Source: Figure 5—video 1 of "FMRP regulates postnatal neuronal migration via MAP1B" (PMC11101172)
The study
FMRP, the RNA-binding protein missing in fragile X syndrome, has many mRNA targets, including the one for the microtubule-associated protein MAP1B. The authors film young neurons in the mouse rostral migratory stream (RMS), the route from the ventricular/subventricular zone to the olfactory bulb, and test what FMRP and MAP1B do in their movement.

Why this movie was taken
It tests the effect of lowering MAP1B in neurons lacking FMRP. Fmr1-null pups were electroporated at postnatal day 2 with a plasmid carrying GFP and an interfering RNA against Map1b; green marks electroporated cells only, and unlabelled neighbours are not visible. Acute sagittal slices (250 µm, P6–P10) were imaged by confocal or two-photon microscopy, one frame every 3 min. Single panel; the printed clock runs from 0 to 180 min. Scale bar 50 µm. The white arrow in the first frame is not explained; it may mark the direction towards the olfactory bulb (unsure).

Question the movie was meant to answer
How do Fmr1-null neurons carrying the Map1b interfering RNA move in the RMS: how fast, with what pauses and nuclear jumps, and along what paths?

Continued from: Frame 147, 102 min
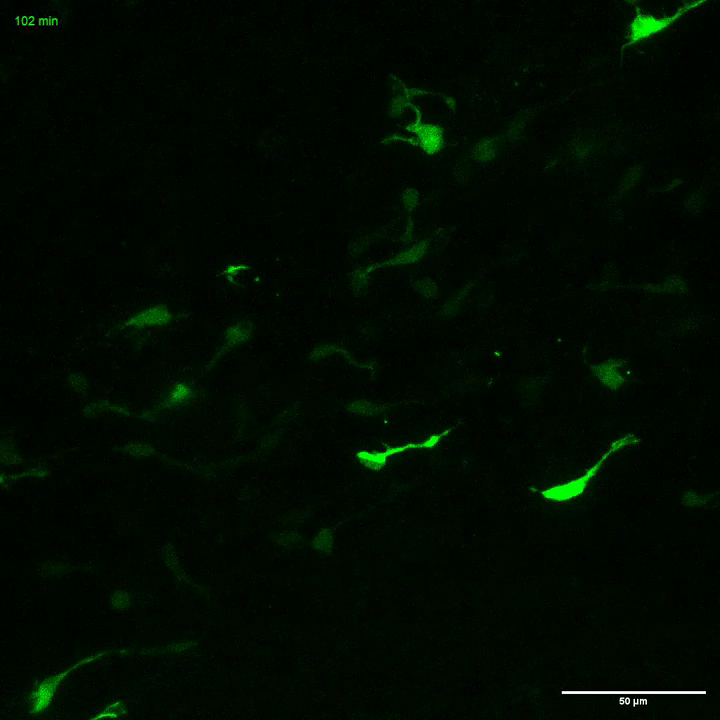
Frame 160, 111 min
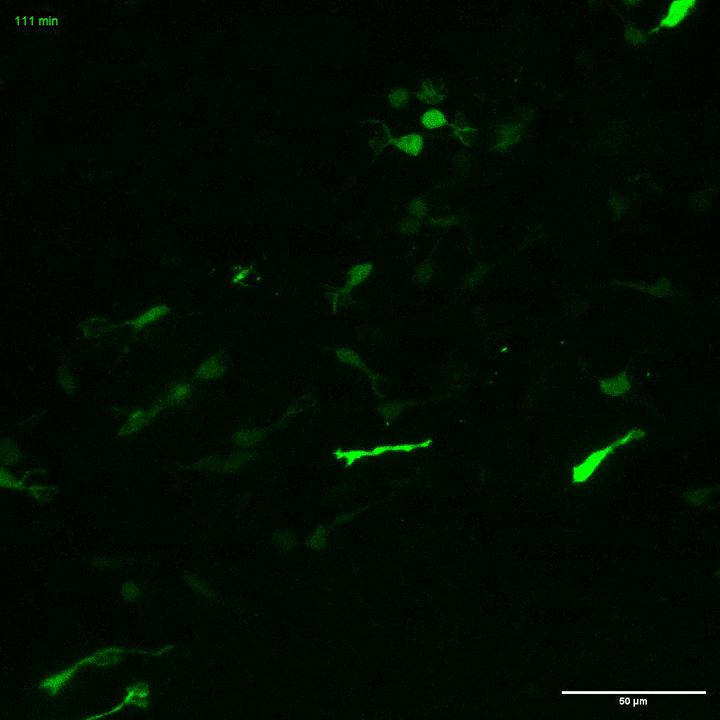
The neurons are bringing somata up behind established processes, in both directions along the stream. The bright neuron ahead of centre advances about 11 µm over an almost fixed tip. Its trailing tail persists at first, then withdraws, leaving a blunt rear; this fits dynein pulling ahead and actomyosin releasing and squeezing the rear. Against the arrow, a neuron near the middle moves its soma about 19 µm through three successive steps, while its growth cone splits and splays farther back. Its reversed polarity is therefore sustained.

In the branched group near the front, the two bright somata that had slid over each other separate again by 105 min, both round and with processes pointing apart. Since both were present before they overlapped, this is two neurons passing or touching, not a division.

The thin cell retracts its forward end about 12 µm, mostly in the last 3 min, and pushes rearward about 8 µm. It crawls as a whole, yet its widest part is only about 3 µm, about half the width of neighbouring somata, so no ordinary nucleus is evident in this plane.

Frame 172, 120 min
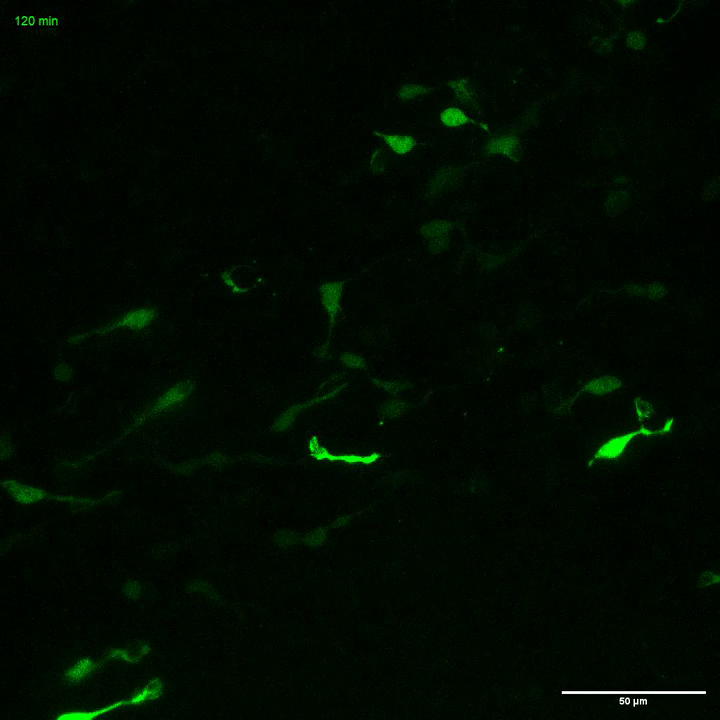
The neurons combine nuclear movement with branching of the leading process. The bright neuron ahead of centre jumps about 9 µm by 114 min, then slows and stops. By 117 min its leading process has forked; the arm pointing across the stream then shortens to a loop-like ending while the other persists, but neither has been lost, so the choice is still open.

Near the middle, the reversed neuron replaces its splayed growth cone with a single process turned across the stream, and its soma follows about 12 µm. Reversed polarity can therefore also be steered. Other neurons still go forward: one behind the centre advances soma and tip together by 12–14 µm.

In the branched group, the two bright somata move apart, from about 12 to 21 µm, each keeping its own process, so they are independently polarized.

The thin cell extends another 8 µm rearward, then retracts its front about 15 µm in the last 3 min. Rear release thus lags front growth; its nucleus remains unidentified.

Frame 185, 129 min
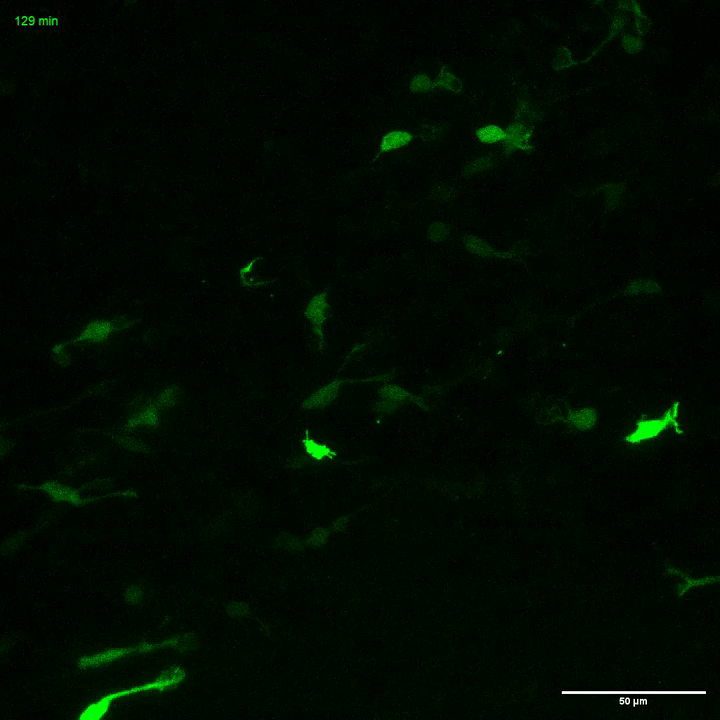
The neurons are moving nuclei into processes built earlier, in both directions and with pauses. The bright neuron ahead of centre holds still until 123 min, then advances its soma about 14 µm in two nearly equal 3-min steps into the base of its fork, while both arms still splay at 126 min. The nucleus can therefore move before the fork resolves. Beside it, a neuron waits 3 min, stretches into its rear-pointing process, then rounds up about 13 µm away, as dynein traction and actomyosin squeezing would produce. Near the rear, another backs up about 15 µm by 126 min, then pauses.

In the branched group, one bright soma jumps about 11 µm by 123 min, pauses, then reaches a labelled neighbour, possibly using it as substrate. Its partner stays put while replacing its process with one pointing elsewhere, so polarity is reset during a nuclear pause.

The thin cell retracts its front about 15 µm without extending its rear, compacting to roughly 11 µm with short spikes. Its contractility persists, but rearward crawling has stalled; stress is possible, and its nucleus remains unidentified.

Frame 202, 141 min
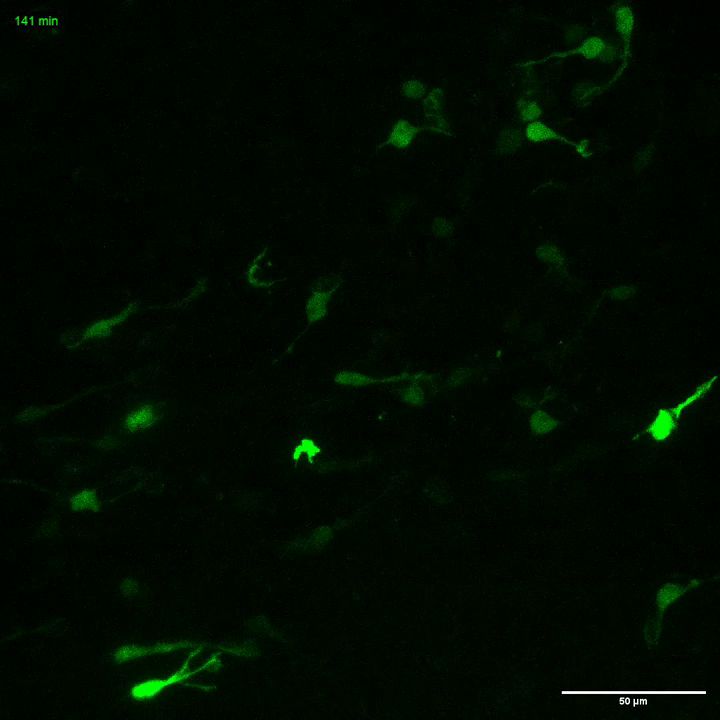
The neurons combine branch selection with nuclear movement, and a fork does not have to resolve before the soma moves. The bright neuron now rearmost, which entered behind the earlier rear neuron and runs beside it, advances about 20 µm in fairly even steps while its leading process splits into three arms. Its nucleus probably follows microtubules in the shared shaft while the tips explore. The bright neuron ahead of centre instead nearly pauses, withdraws one arm into a loop beside its soma and extends the other about 16 µm.

Reversed neurons use the same cycle. The one that rounded up earlier shifts about 4 µm, holds while it stretches, then jumps about 7 µm by 138 min, for roughly 14 µm rearward in all. Another enters at the front behind a forked process, keeps one branch and draws its soma in against the arrow.

In the branched group, the moving soma passes its labelled neighbour, so any contact was brief; its partner stays put but sprouts a process on its opposite side. The compacted thin cell only rearranges its protrusions, so its crawling remains stalled.

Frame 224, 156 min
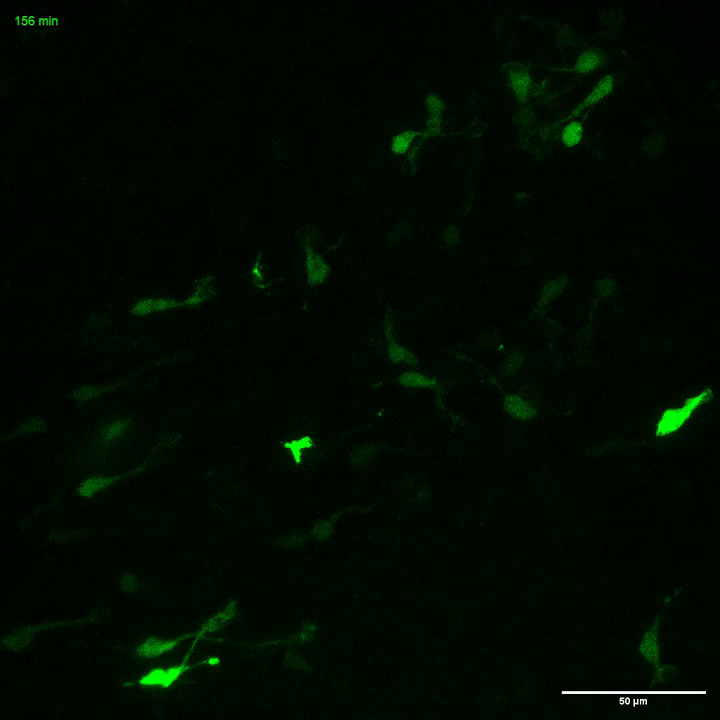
The neurons again trade branch selection for nuclear movement. The rearmost bright neuron slows to about 6 µm in 15 min while its three arms sort out: one disappears, one thins to a terminal bulb, as retracting processes often do, and one probably extends nearly 20 µm, though it crosses a neighbour. The bright neuron ahead of centre stays rounded until about 150 min, then stretches into a spindle as cytoplasm fills the base of its leading process. Its rear edge stays in place and its soma centre moves only about 2 µm, so this is a change of shape, not a completed nuclear jump.

Behind centre, another neuron barely moves until 147 min, then advances about 17 µm in 9 min. Near the branched group, a soma jumps about 12 µm into its process, then pauses, round and processless.

Reversed neurons vary too. One at the front edge moves about 25 µm backward in uneven steps of 3–9 µm, the one that entered behind a forked process covers about 19 µm, mostly between 147 and 153 min, and another mostly pauses while building a process nearly 30 µm long. The compacted thin cell remains stalled.

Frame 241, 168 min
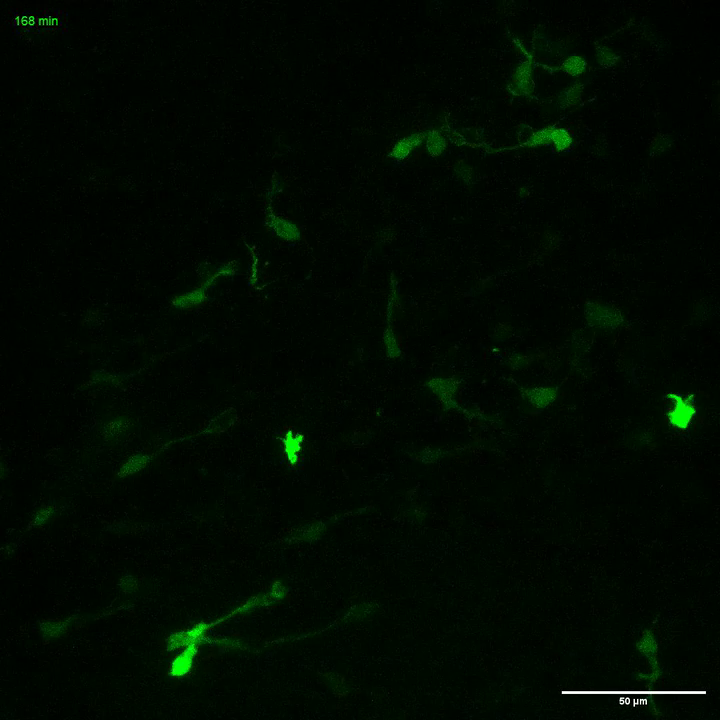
The neurons show that a leading process can be consolidated or lost before the nucleus moves. The rearmost bright neuron resolves its arms: the bulb-ended one disappears by 162 min, and the surviving arm, now clearly its own, extends about 15 µm. The soma follows by about 9 µm. Its outline looks two-lobed at the end because its shaft crosses the soma of the neighbour, which lay separately beside it at 162 min.

The bright neuron ahead of centre does the opposite. It draws its cytoplasm back into a round soma, raises a membrane loop, then loses its long process, leaving short spikes and almost no net advance; actomyosin contraction with microtubule withdrawal could explain this reset.

Reversed traffic continues: the front-edge neuron travels roughly 25 µm backward and by 165 min slides over a round neighbour, so the two look like one bright mass. Behind centre, another creeps until 162 min, then moves about 13 µm, mostly across the stream, as its new process lengthens the same way. The stalled thin cell only reshapes.

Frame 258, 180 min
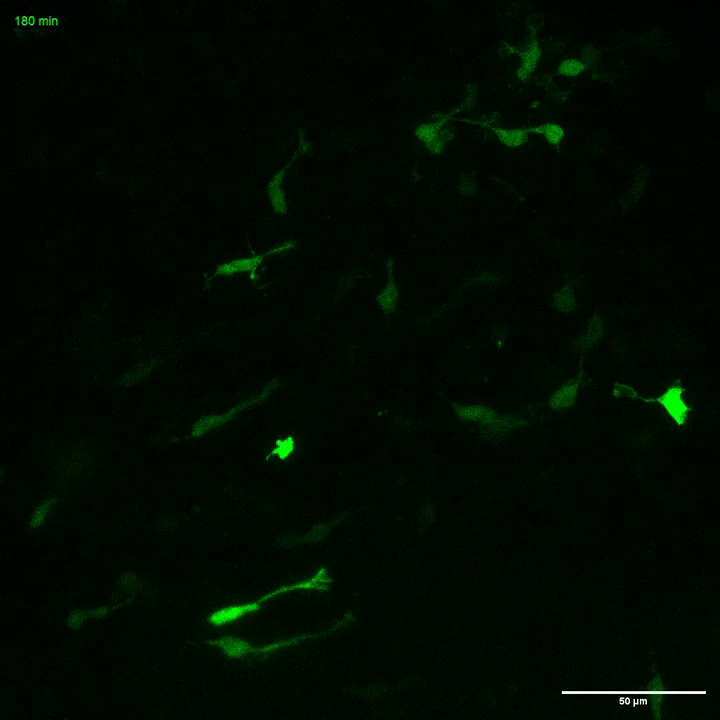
The movie ends with neurons still completing nuclear jumps. The rearmost bright neuron advances its soma about 24 µm, with a near-pause between 171 and 174 min, while its tip gains about 17 µm and reopens as a fork. Its overlapped neighbour emerges as a separate soma and also moves forward, over an almost fixed tip, so neither cell blocks the other. Behind centre, another neuron moves soma and process together, about 28 and 20 µm.

The bright neuron ahead of centre repolarizes: a membrane loop gives way to a rear-pointing process about 16 µm long, its soma nearly still. Near the front, the reversed neuron clears its round neighbour: their shared bright mass resolves into two somata by 171 min, and the reversed one ends about 10 µm farther rearward. Both were visible before they overlapped, so this is one neuron passing another, not division. The compacted thin cell stays put.

These neurons can extend, pause, jump and reverse. Whether lowering MAP1B improved this requires measured comparison with control and untreated Fmr1-null neurons.

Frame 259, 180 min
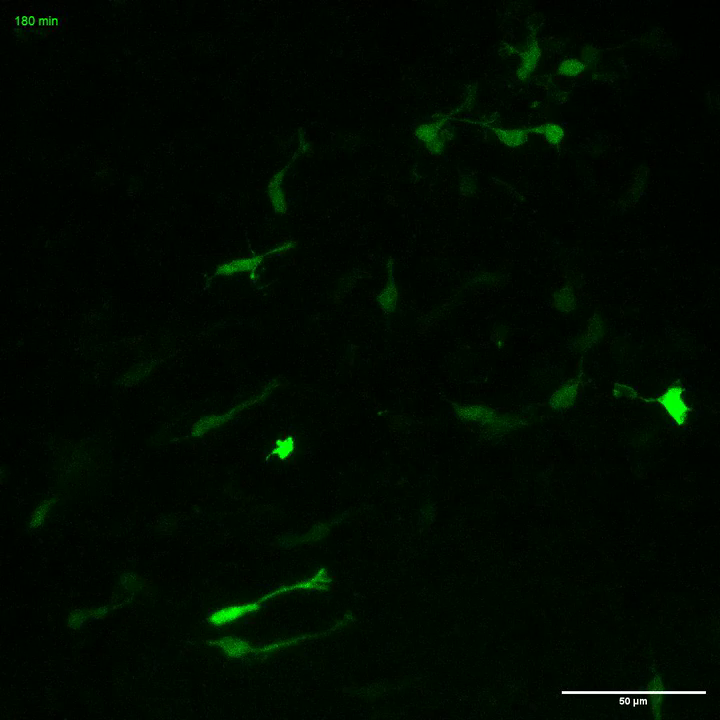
The neurons show no change here, and the clock still reads 180 min, so this is the same time point repeated rather than a moment when every neuron paused together. Every soma, process and growth cone keeps its place, including the rearmost bright neuron's forked tip and the rear-pointing process of the bright neuron ahead of centre. Over a real 3-min step, at least some of these cells have usually moved or reshaped, so this stillness should not be counted as pause time or used to lower their speed.

The last state therefore stands: the neurons are caught at different stages of the cycle, some with long leading processes that their nuclei may yet follow, others round or short-processed. Which would have jumped next, and what lowering MAP1B contributed, this frame cannot say.

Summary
Labelled Fmr1-null neuroblasts carrying the Map1b interfering RNA migrate by a cycle. A leading process extends or branches, the nucleus pauses, the soma jumps and the rear retracts. Microtubules and dynein ahead with actomyosin behind would explain this, but none is labelled. One neuron shows the full sequence: it favours one of three arms by 12 min, keeps its soma nearly still until 36 min, then advances about 10–13 µm by 42 min. The longest-process neuron jumps repeatedly from 12 to about 81 min, then nearly stops as its process arches off axis. Not every cell alternates so strictly: outgrowth and soma movement overlap in some (42–48 min, 168–180 min).

Polarity is labile. Neurons move against the arrow from about 12 min to the end, and reversed cells use the same cycle (33–57 and 93–111 min). The formerly three-armed neuron goes on jumping to about 129 min, then reshapes without much advance, retracts its long process by 168 min and sends one rearward by 180 min. At the rear of the field, another bright neuron still advances about 24 µm in the last 12 min. Bright somata that seem to split (96–111 and 165–171 min) are neurons passing over one another, not divisions.

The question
Partly. The movie shows how these neurons move, but alone not what lowering MAP1B changed. Many soma jumps cover 8–15 µm in one or two frames, separated by pauses from one frame to about 30 min (12–18, 36–42, 69–78 and 147–156 min). Cells differ widely: from 0 to 180 min the three-armed neuron gains about 93 µm along the arrow (about 31 µm/h), while the longest-process neuron gains about 118 µm in its first 78 min (about 90 µm/h); tissue drift along that axis was under 1 µm. Paths range from nearly straight to steered or reversed (33, 102–120, 129–168 min).

Automatic tracking applied identically to the paper's example movies gives mean soma speeds of roughly 55 µm/h in control, 30 µm/h in Fmr1-null and 55 µm/h here, and steps under 2 µm make up about 55%, 78% and 55%. That is what a rescue of speed and pausing would look like. About 15–20% of tracks run backward in all three movies, so reversal is not special to this treatment. But this is one slice each, in two dimensions, and differences between slices could produce it; a real test needs several animals, Fmr1-null neurons with control RNA, and measured MAP1B.

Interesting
First, reversals are sustained and steered (93–120 min), so cells may repolarize rather than slip backward. I am confident of the movement, but not of its cause: control neurons also reverse, and slicing may disturb guidance. Labelling centrosomes and comparing genotypes would test whether centrosome position predicts direction.

Second, a soma can advance while its leading process is still forked (123–129 and 132–141 min), yet one neuron retracts its whole process without net advance (156–168 min). Branch choice and nuclear movement may be separately controlled. I am moderately sure, since cells overlap in depth. Microtubule-tip and nuclear markers with volume imaging would test it.

Third, one thin cell crawls nearly 90 µm against the arrow by 129 min, already drifting that way while compact in the first 42 min, then compacts and stalls. Its motility is clear, its identity is not: when stretched it is only 2–4 µm wide, against 5–6 µm for neighbouring somata. It could be an anucleate fragment, a stressed neuroblast, another cell type, or a phagocyte carrying engulfed GFP, since amoeboid microglia are present in the early postnatal stream (PMC9910579). Chromatin, cell-death and lineage markers would distinguish these.

